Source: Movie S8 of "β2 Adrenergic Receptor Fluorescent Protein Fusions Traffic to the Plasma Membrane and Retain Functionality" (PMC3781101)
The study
The authors fuse seven fluorescent proteins, one at a time, to the carboxyl terminus of the mouse β2 adrenergic receptor (β2AR), a G-protein coupled receptor. They express the fusions in OP 6 cells, a mouse olfactory placode line with long extensions and many filopodia, and test where the receptor goes and how it responds to its ligand, isoprenaline.

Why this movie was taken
It is the no-ligand comparison for a set of live movies in which cells expressing the fusions receive 10 µM isoprenaline. One live OP 6 cell transiently expresses β2AR::GFP; no isoprenaline is added. Green shows the receptor fusion, wherever it is in the cell; there is no other marker. Single panel. The methods describe single-plane spinning disk confocal images every 5 min for 20 min (60x oil lens), which fits the 5 frames here. No clock or scale bar is visible in the frames supplied, and the pixel size is not given.

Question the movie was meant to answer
Where is β2AR::GFP in a cell without added ligand, and does its distribution change over the recording?

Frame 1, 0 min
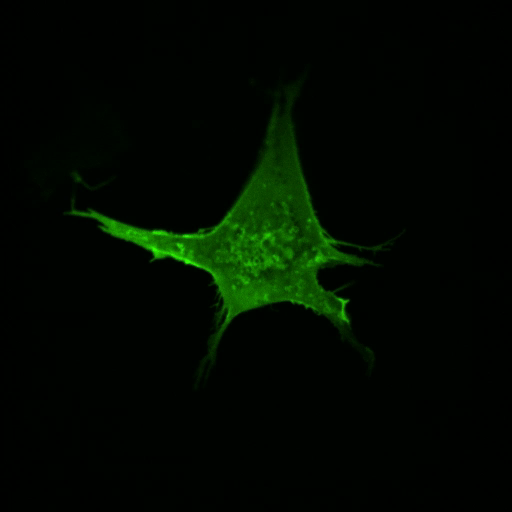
The β2AR::GFP fusion in this OP 6 cell is already spread along the plasma membrane but also fills a substantial internal pool, with no isoprenaline added. The β2AR is a seven-helix receptor made in the ER and carried through the Golgi to the surface. In other cells, agonist makes it activate Gs and raise cAMP; GRKs then phosphorylate its tail, arrestin binds, and clathrin-coated pits carry it into endosomes, for recycling or degradation. GFP sits on that cytoplasmic tail, so this ligand-free cell sets the baseline for any redistribution isoprenaline might cause.

Receptor outlines the cell body and reaches into the long extensions and fine filopodia, as expected for a protein that moves within the membrane. The rim is strongest along one extension, perhaps where membrane is folded or stands upright through the optical section. Inside, receptor marks clustered puncta and small rings in the central cell body, with a few in that extension. The rings suggest receptor in the limiting membrane of vesicles, possibly endosomes or lysosomes, though Golgi or other secretory compartments could contribute; no second marker separates them. The diffuse signal between them is probably ER or the membrane against the coverslip. One frame cannot show whether these compartments are filling, emptying or at steady state.

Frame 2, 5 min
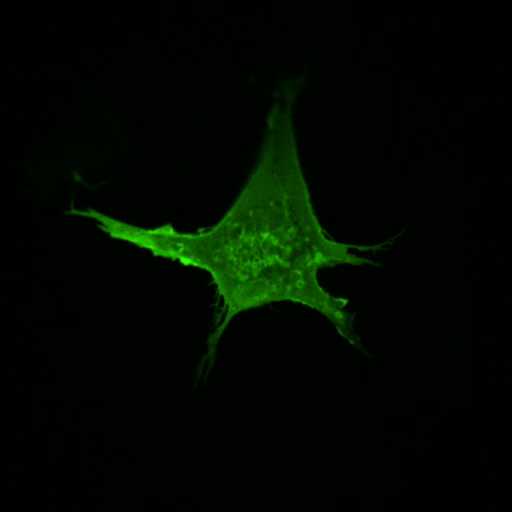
The cell remodels its edges while the receptor keeps its overall split between surface and interior, so five minutes without added ligand brings no obvious net internalisation. Along the receptor-rich extension, one margin pushes out a small triangular sheet; on the opposite margin, the earlier spiked protrusion has flattened and a bright fold has formed nearer the cell body. This turnover is probably actin-driven ruffling. Receptor rides along with the membrane, so the brighter folds more likely reflect stacked membrane than new delivery, which supports the earlier suggestion of folding.

Elsewhere, a thin web widens between two neighbouring processes. The next process along draws in its dim, hooked tip and ends up roughly a sixth shorter. Its side filopodium goes and its tall bright fold shrinks to a small flap. Retraction is the simplest reading, although a thin tip could also lift out of the optical section. Many of the fine filopodia persist.

The central puncta stay clustered but rearrange, and distinct rings now show in the lower cell body and in the shortened process. These vesicles may have moved along microtubules, grown, or drifted into the optical section; five-minute sampling cannot tell these apart.

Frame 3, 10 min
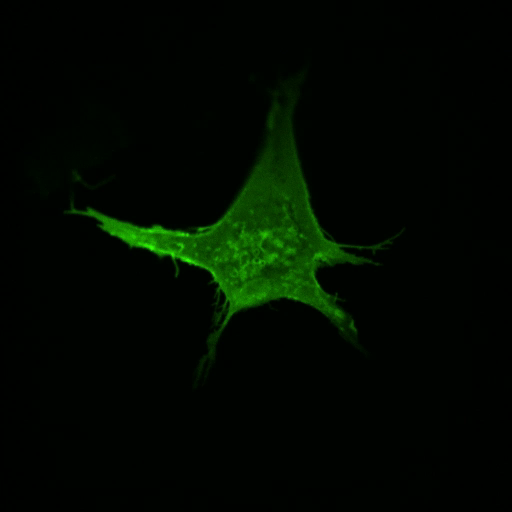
The cell keeps recycling its edge without shifting the receptor inward: β2AR::GFP still lines the surface beside a large internal pool, so ten ligand-free minutes give no obvious net internalisation. On the receptor-rich extension, the triangular sheet has collapsed to a low bump and the bright fold opposite has gone. Such brief local brightness fits ruffling membrane better than lasting receptor delivery. A slender receptor-bearing process now projects near the lost fold, either a new actin-driven filopodium or a retraction fibre left as the ruffle withdrew.

Across the cell, the web between the neighbouring processes has pulled back, and another process has exchanged its bright flap for fine spikes.

Small rings now stand out among the central puncta, while those in the lower cell body and reshaping process are no longer distinct. Vesicles are probably moving, with some crossing the optical section, so this is not evidence of more endocytosis. A hooked structure in the extension persists, so not every compartment turns over at this pace.

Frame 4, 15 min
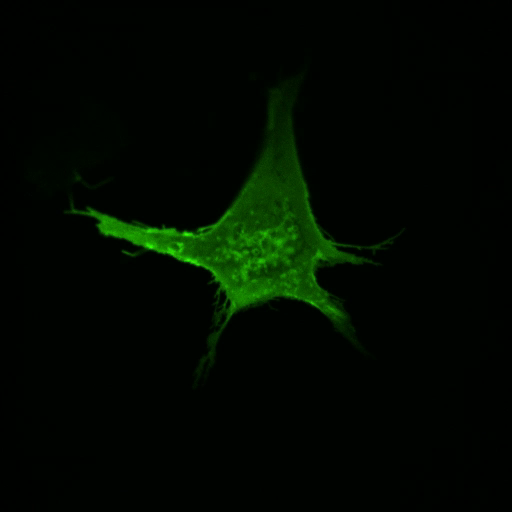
The receptor keeps its split between surface and interior after fifteen ligand-free minutes: β2AR::GFP still lines the plasma membrane, with no obvious net move inward, while membrane on both sides of that split keeps reshaping.

In the receptor-rich extension, the hooked structure keeps its bend, but bright membrane at the nearby margin now nearly closes it into a loop around a dim centre. It may be a vacuole or macropinosome with receptor in its limiting membrane, or a surface fold cut by the optical section.

A slender, kinked process now leaves the same margin and points toward the extension's tip, but its base lies farther out than the base of the one seen at 10 min, by about the length of that process. Swinging about a fixed root therefore cannot explain it. The process has slid sideways, or it has gone and another has grown. Sideways-moving filopodia are known in other cells (PMC2910478), but a five-minute gap cannot settle this. Along the opposite margin, the low bump has become an uneven ledge with a small spike, and a thin strand has appeared nearer the tip, consistent with continued actin-driven ruffling.

Central puncta have regrouped into a more connected-looking cluster with fewer distinct rings, though at least one clear ring remains. Vesicle movement, tubule formation or focus could explain this; fusion is not shown.

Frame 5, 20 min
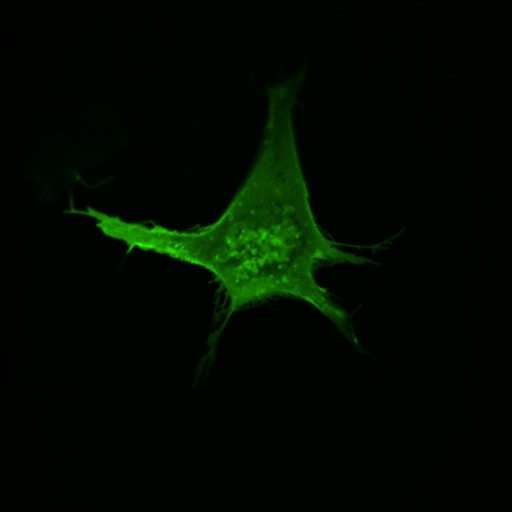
The receptor ends the recording as it began, on the plasma membrane and in a large internal pool, so twenty ligand-free minutes bring no obvious net internalisation. The outer rim still holds about the same share of the cell's signal, near 13%. Balanced endocytosis and recycling could still be running, since steady images cannot reveal flux.

In the receptor-rich extension, the near-closed loop has given way to a few small puncta and short curved pieces. A macropinosome may have shrunk or shed tubules, or a surface fold may have flattened or left the optical section. On the same margin, a short bright spur continues as a faint trace away from the cell. Its base sits still nearer the tip than that of the kinked process, so this is either the same process sliding on and tilting out of focus or a new one. Opposite, the uneven ledge has smoothed and a thin membrane arch now encloses a gap.

The process that shortened in the first five minutes gains a side filopodium and a bright spot part-way along. A very faint thread runs beyond its dim end, either a new filopodium or a retraction fibre; the thicker part has not clearly shortened. Between this process and its lower neighbour, the cell's concave edge has drawn back by about 2% of the cell's length since the start, leaving fine dim strands.

Central compartments look more clumped, with darker gaps between them and fewer small puncta outside the cluster. Without a matching loss at the rim, vesicle regrouping or a small focus change explains this better than new uptake.

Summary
In this OP 6 cell, the β2AR::GFP fusion occupies two membrane pools: the plasma membrane, including fine filopodia, and a cluster of internal compartments. From other cells, new receptor is known to reach the surface through the ER and Golgi. Agonist then drives arrestin- and clathrin-dependent uptake, followed by recycling or, after long exposure, traffic through lysosomes (PMC2569931). No agonist was added here, and both pools persist from 0 to 20 min.

The cell itself stays active, probably through actin. On the receptor-rich extension, a triangular sheet rises by 5 min and collapses by 10 min. A slender process appears there at 10 min; at 15 and 20 min a process on the same margin has its base successively nearer the tip, so it has slid along the margin or been replaced. A hooked structure present from the start is nearly closed into a loop at 15 min and is in pieces at 20 min. Another process draws in its hooked tip between 0 and 5 min. Central rings and puncta rearrange throughout and look most clumped at 20 min. Receptor thus moves with remodelling membrane without an obvious net shift inward.

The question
Without added ligand, β2AR::GFP lies on the plasma membrane and in a substantial internal pool, and this broad distribution hardly changes. All five frames show both pools. From 0 to 20 min the outer rim goes from about 14% to 13% of the cell's signal and mean brightness deep inside stays within a few percent, while total signal falls about 6%, as mild bleaching or focus drift could cause. The interior changes in arrangement: compartments contrast more with the gaps between them, and small puncta outside the central cluster become fewer. In the isoprenaline movie of another β2AR::GFP cell, distinct puncta instead rise to a peak at 10 to 15 min, mostly outside the centre. That contrast argues against agonist-like uptake here, although it compares only one cell with one cell, and a shift of a few percent is not excluded. The isoprenaline cell also has a central cluster in its first frame, so such a pool is not unique to this cell. One optical plane and no compartment marker leave its identity, and any balanced endocytosis and recycling, unresolved.

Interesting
1. The concave margin between the two lower processes retreats steadily, by 2 to 3% of the cell's length in 20 min, with fine strands along it by the end. The central compartments shift the same way by a smaller amount, while the upper and lower-left processes stay put. Contractile tension between adhesions could pull the body and edge inward and leave retraction fibres. I am sure of the retreat, but not of its cause. Blebbistatin, with paxillin and actin labels, would test this.

2. Some filopodia, including the long branched one, persist in every frame, while other protrusions change within five minutes. Stable ones may be anchored to the substrate, as focal complexes can anchor filopodia elsewhere, while other filopodia slide sideways (PMC2910478). The difference is clear; anchoring is a guess. Faster imaging with adhesion and actin markers would test it.

3. Receptor-lined rings appear without added agonist, and the extension's loop breaks up between 15 and 20 min. These could be endosomes, lysosomes or macropinosomes, reflecting constitutive uptake or overexpression. In unstimulated HEK293 cells, tagged β2AR typically sits at the plasma membrane (PMC2569931), whereas the delta opioid receptor shows slight agonist-free uptake (PMC4388511). Confidence is moderate for vesicles and low for identity. Dextran uptake, Rab5 and LAMP1 markers, z-stacks and low-expressing cells would separate these, and an inverse agonist would test for basal receptor activity.

